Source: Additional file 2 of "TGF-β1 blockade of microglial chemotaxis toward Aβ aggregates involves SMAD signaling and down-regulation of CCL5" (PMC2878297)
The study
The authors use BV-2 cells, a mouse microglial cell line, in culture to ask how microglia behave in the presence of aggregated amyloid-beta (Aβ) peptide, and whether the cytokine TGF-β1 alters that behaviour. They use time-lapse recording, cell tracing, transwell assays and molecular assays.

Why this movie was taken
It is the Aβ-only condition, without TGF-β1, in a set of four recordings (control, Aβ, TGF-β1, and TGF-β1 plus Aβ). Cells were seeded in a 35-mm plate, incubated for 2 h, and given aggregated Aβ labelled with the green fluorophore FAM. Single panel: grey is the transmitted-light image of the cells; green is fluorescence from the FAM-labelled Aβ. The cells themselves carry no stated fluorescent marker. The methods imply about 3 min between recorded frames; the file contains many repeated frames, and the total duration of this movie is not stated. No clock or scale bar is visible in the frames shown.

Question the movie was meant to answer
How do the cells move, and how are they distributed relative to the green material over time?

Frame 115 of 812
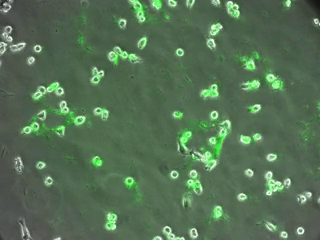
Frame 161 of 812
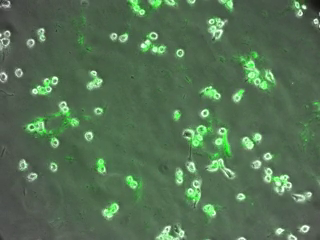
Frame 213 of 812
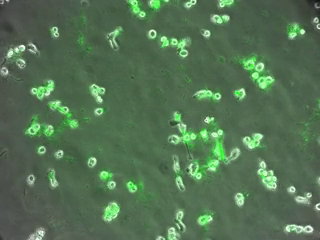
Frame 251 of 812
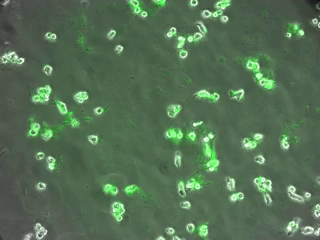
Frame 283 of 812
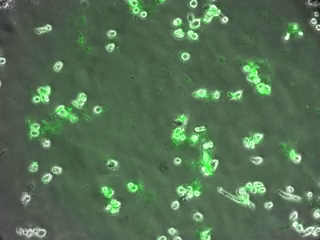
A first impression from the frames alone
At least two cells turn into small, refractile, immobile bodies at the cord within the same sampled interval. The notes record one probable death above the cord. The close-ups suggest a second. At frames 163-186 an ordinary ring-like cell sits on the cord's upper tip. By frame 209 two small, solid, bright bodies occupy that place, while the round cell above has become a lobed fragment. The bodies stay small, do not spread and remain by the cord for hundreds of frames, unlike neighbouring cells. Two changes within about 23 file frames at the densest peptide could mean local toxicity or a contact-triggered change. Coincidence, or division into daughters that failed to spread, remains possible. Cell identity across the sampled frames is inferred.

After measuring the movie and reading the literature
One cell breaks up while its neighbour splits
Beside a dense amyloid deposit, one round microglial cell broke into a small fragment while the next cell split into two equal halves that stayed round; two similar break-ups were seen in the dish without amyloid, so local amyloid toxicity is not shown.

No death dye, DNA marker or reliable count by distance from Aβ exists here, so cause is untested. What can be tested is what each cell did, image by image.

The first reader suspected at least two local deaths at and above a dense Aβ cord. Every distinct image from 171 to 217 shows instead one break-up and one split: two cells, two different events.

The upper cell was a round ring from the first frame. It became a filled bright disc at 181-189, broke into three lobes within one image, and settled as a small dumbbell. Its outline fell from about 55 to about 35 pixels and the remnant stayed for hundreds of frames. Death is the natural reading, perhaps during mitosis.

The tip cell was irregular early, rounded up, became oval, and between 187 and 189 split into two equal bodies: 62 pixels became 39 and 40. A division is the likeliest reading, so the two tip bodies are probably sisters. One reference division away from dense peptide looks similar at cleavage. The comparison also goes against a fully normal division: reference daughters stretch and keep ring centres, while the tip pair stays round with bright centres to about frame 463. Focus explains part of that look, since dark centres reappear at 275-291. The pair shifts about 20 pixels, so 'immobile' is too strong.

In the dish without Aβ, two isolated round cells also turned into small bright dumbbells. One was followed for almost 500 file frames, the other only briefly before the movie ended. They kept more of their area and ring-like centres than the remnant at the cord, so the match is close rather than exact. One further break-up occurs in the TGF-β1 plus Aβ movie; TGF-β1 alone was not searched. These events show that Aβ is not needed for such a break-up. They do not give rates, and a modest Aβ effect is not excluded. The near coincidence at the cord, one image apart, was picked after the fact.

The paper reports clustering, tracks and speed; a word search finds no cell death or division, and Figures 3 and 4 show neither. Apoptosis of BV2 cells given Aβ25-35 is already reported by population assays. What is left is one pair of daughters that did not spread on the peptide: a weak lead. The small bodies are real; a joint death of two cells is not shown.

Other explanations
A. Local Aβ toxicity acts on both cells at once (~10-15%). For: both beside the cord, one image apart; tip bodies stay small and refractile; BV2 apoptosis with Aβ25-35 is published (PMC11335668). Against: the tip cell splits into equal halves; the upper cell had been round since frame 1; 2 break-ups without Aβ. Other cells near the cord persist by eye, but were not counted.
B. The tip cell divided and both daughters then died or arrested on the peptide (~25%, overlaps with the best explanation). For: no spreading for about 90 images. Against: one pair only, focus-dependent look, areas roughly steady (about 24-50 px).
C. Upper cell died in, or went through, an abnormal three-way division (~35%, as the route). For: filled bright disc, then three lobes. Against: no DNA marker; 320x240 pixels; round cells are common.
D. Tip cell split by apoptotic fragmentation that happened to be equal (~20%). For: solid bodies that do not spread. Against: equal halves in one image after rounding-up.
E. Bodies arrived from elsewhere (<3%): excluded in consecutive images.
F. Compression or focus artefact (<3%): separate bodies persist, though brightness varies with focus.

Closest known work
Nearest opened: PMC11335668 (passages): more apoptotic BV2 cells and caspase-3 activation after 24 h with 10 µM Aβ25-35; same cell line and a related peptide, but population assays, no single-cell contact or timing. PMC2878297 (source; opened): same recording, clustering only. PMC9105787 (passages opened): death and viability of neurons with BV-2; not a match. PMC6303304 (abstract only): single-cell timing of division and apoptosis, other cells. PMC8737330 (abstract only): microglia carry Aβ. Left as new: one pair of daughters that did not spread on Aβ, without a test of cause.

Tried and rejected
Temporal-median maps could not separate resting cells from fragments in clusters. Bright-filled-disc detection gave 89 candidates, mostly overlapping or resting cells; it recovered the upper cell (f189, x208, y114) but is no reliable death detector, so no density-versus-distance count was made. One TGF-β1+Aβ candidate later extended processes and was rejected as death. First tracks in a check jumped to neighbours (upper after about frame 257, tip after about 221); values after those frames come from a check.

